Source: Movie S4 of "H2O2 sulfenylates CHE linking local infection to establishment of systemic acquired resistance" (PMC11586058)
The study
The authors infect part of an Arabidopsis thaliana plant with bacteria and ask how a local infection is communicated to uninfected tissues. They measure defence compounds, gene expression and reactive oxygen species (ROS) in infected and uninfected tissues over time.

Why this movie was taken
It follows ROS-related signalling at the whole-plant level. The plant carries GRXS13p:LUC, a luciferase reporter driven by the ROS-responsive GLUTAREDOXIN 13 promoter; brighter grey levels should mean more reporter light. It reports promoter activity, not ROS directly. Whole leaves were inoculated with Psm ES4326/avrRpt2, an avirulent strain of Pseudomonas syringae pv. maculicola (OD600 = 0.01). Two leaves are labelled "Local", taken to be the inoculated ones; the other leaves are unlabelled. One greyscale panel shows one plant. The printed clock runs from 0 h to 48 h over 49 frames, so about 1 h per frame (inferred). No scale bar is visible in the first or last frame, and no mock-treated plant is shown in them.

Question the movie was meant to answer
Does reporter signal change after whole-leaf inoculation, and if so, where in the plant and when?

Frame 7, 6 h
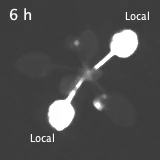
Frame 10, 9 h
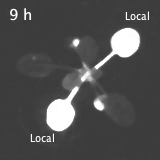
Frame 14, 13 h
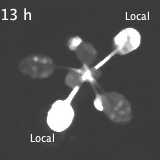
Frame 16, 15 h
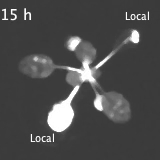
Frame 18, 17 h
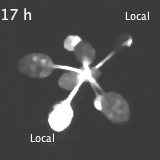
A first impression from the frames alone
Distal blade foci switch on before the petioles that should carry the signal. Frames: one older blade has a focus by 9 h, and both large blades carry many foci by 12 h, while their petioles are still weak. Those petioles brighten strongly only at 15-17 h, from the stem outward, and the blades gain little then. This order is opposite to a front passing stem, petiole, blade. Established: electrical and calcium signals can cross a petiole within minutes, and volatile signals can bypass it. Inference: there may be two systemic phases, first a fast or airborne cue read by scattered competent blade cells, then a slower response confined to petioles. The petioles may instead need more input, or express luciferase later, and one petiole was faintly active at 8-9 h.

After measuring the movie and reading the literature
Blades reach strong glow before their stalks
In 7 of 8 uninfected leaves measured, the blade's brightest spots reached half strength before the leaf stalk did, but in the featured plant the stalk's first weak rise came no later than the blade's in 3 of 3 leaves, so the movie gives no good reason to suppose a signal that bypasses the stalk.

The first reader proposed that distant blades light up before the petioles that should carry the signal, and suggested an airborne or fast cue. Two tests that this needs, mock plants and a blocked petiole or volatile, do not exist here, so no cause is tested.

The order of strong signals is real. In Movie S4 the brightest part of the blade reaches half its early maximum at 12 h in 3 of 3 leaves, the petiole at 15-16 h in 3 of 3. In the left leaf the first spot stands out at 8 h, while the distal petiole is 15 grey levels at 14 h and 167 at 16 h, brightening from the stem outward. Saturation, halo and repeated frames do not explain this. Over four movies 7 of 8 leaves have this order; the exception is the S5 top leaf.

The order of first onset is different. All 3 S4 petioles begin their weak first rise at 6-7 h, no later than their blades. So in the plant on which the claim rests, the petiole was not silent before the spots. This does not generalise: over the four movies the distal petiole is strictly first in 2 of 8 leaves, tied in 3 and later in 3. The weak rise is only 7-9 levels in compressed video.

A shared timing effect also matters. Of 12 uninoculated blades, 12 brighten at 12-13 h, 12 dim at 24-25 h and 10 brighten at 35-36 h; this phase ranks first of 20 tested. Plants were in 12 h light/12 h dark, so light transitions are likely but their clock hour is inferred, and the four plants may be just two imaging runs. Blades also brighten between steps, and spot contrast appears before 12 h, so dusk may amplify a pattern but does not create it. Bright patches at 0 h on uninoculated leaves keep spontaneous or handling-related spots possible.

The source text gives about 16 hpi for distal signal in S4, matching the petiole surge, and does not describe earlier blade spots. Fig. 4B shows distal H2O2 raised by 8-12 hpi. Figures 1-4 and S6, S7 and S9 do not plot this reporter. The nearest other paper opened is JISS1::LUC, a faster systemic reporter.

Verdict: strong-signal order confirmed; onset order not confirmed in S4; a bypass signal unsupported though not excluded. Left as new is a modest lead: two spatial phases where the paper names one time.

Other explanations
(a) Petiole-borne signal with little reporter response in the petiole, blade cells being more responsive: about 50%, overlaps with the best explanation. For: petiole onset not later in 3 of 3 S4 leaves; S3 proximal petiole rises at 8 h, foci at 11-12 h. Against: distal petiole later than blade by onset in 3 of 8 leaves; no transport test.
(b) Airborne or fast electrical cue, then a slow petiole phase (first reader): about 10%. For: strong order in 7 of 8 leaves and onset order blade-first in 3 of 8; pinenes contribute to within-plant SAR (PMC6707303). Against: S4 onset 0 of 3 blade-first. Nothing here separates it from (a).
(c) Spontaneous, handling or spray foci for part of the foci: about 25%. For: bright patches on uninoculated leaves at 0 h in 4 of 4 movies, no mock. Against: S4 left and right foci are only 6-9 levels at 6 h.
(d) Saturation, halo or repeated frames: rejected for S4 at 9-17 h; the top-leaf petiole does saturate at 15-18 h.
(e) Different luciferase or luciferin kinetics in petiole and blade: not excluded.

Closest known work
Nearest: PMC11586058 (source, opened): same reporter and movie, 16 hpi distal time, dusk argument. What is left as new is only the 8-12 h blade signal, its order against the petiole surge, and the shared 12-h steps. PMC12830360 (opened in passages): JISS1::LUC appears in the challenged leaf's petiole at about 3 hpi and adjacent leaves at about 4 hpi; same kind of systemic luciferase imaging, different reporter and strain, no later petiole phase in the passages read. PMC6707303 (opened in passages): monoterpenes support within-plant SAR; no reporter foci in passages read. PMC12452835 (opened in passages): redox rhythm gates immune cell death; not systemic foci. PMC3547187: title and abstract only. Older reports of systemic H2O2 micro-bursts are recalled, not found in searches 18 and 23, so untested; they could remove the novelty of the foci.

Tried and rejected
'Petiole always starts first': narrowed, since it is strictly first in 2 of 8, tied in 3, later in 3. 'Petiole leads blade in S5 lower-right': true only for the large late rise (petiole 21-23 h, blade after 36 h); its faint early blade rise comes first. Saturation, halo, repeated frames. Pure global gain change. Dusk as sole origin of foci. Recurrence of the focus pattern on the second night: left r 0.81-0.82 at 34-36 h but already 0.74 at 24-31 h, right only 0.64-0.73, all with a shift search, so not used. Correlations at 8-10 h include blade shape and were not used.

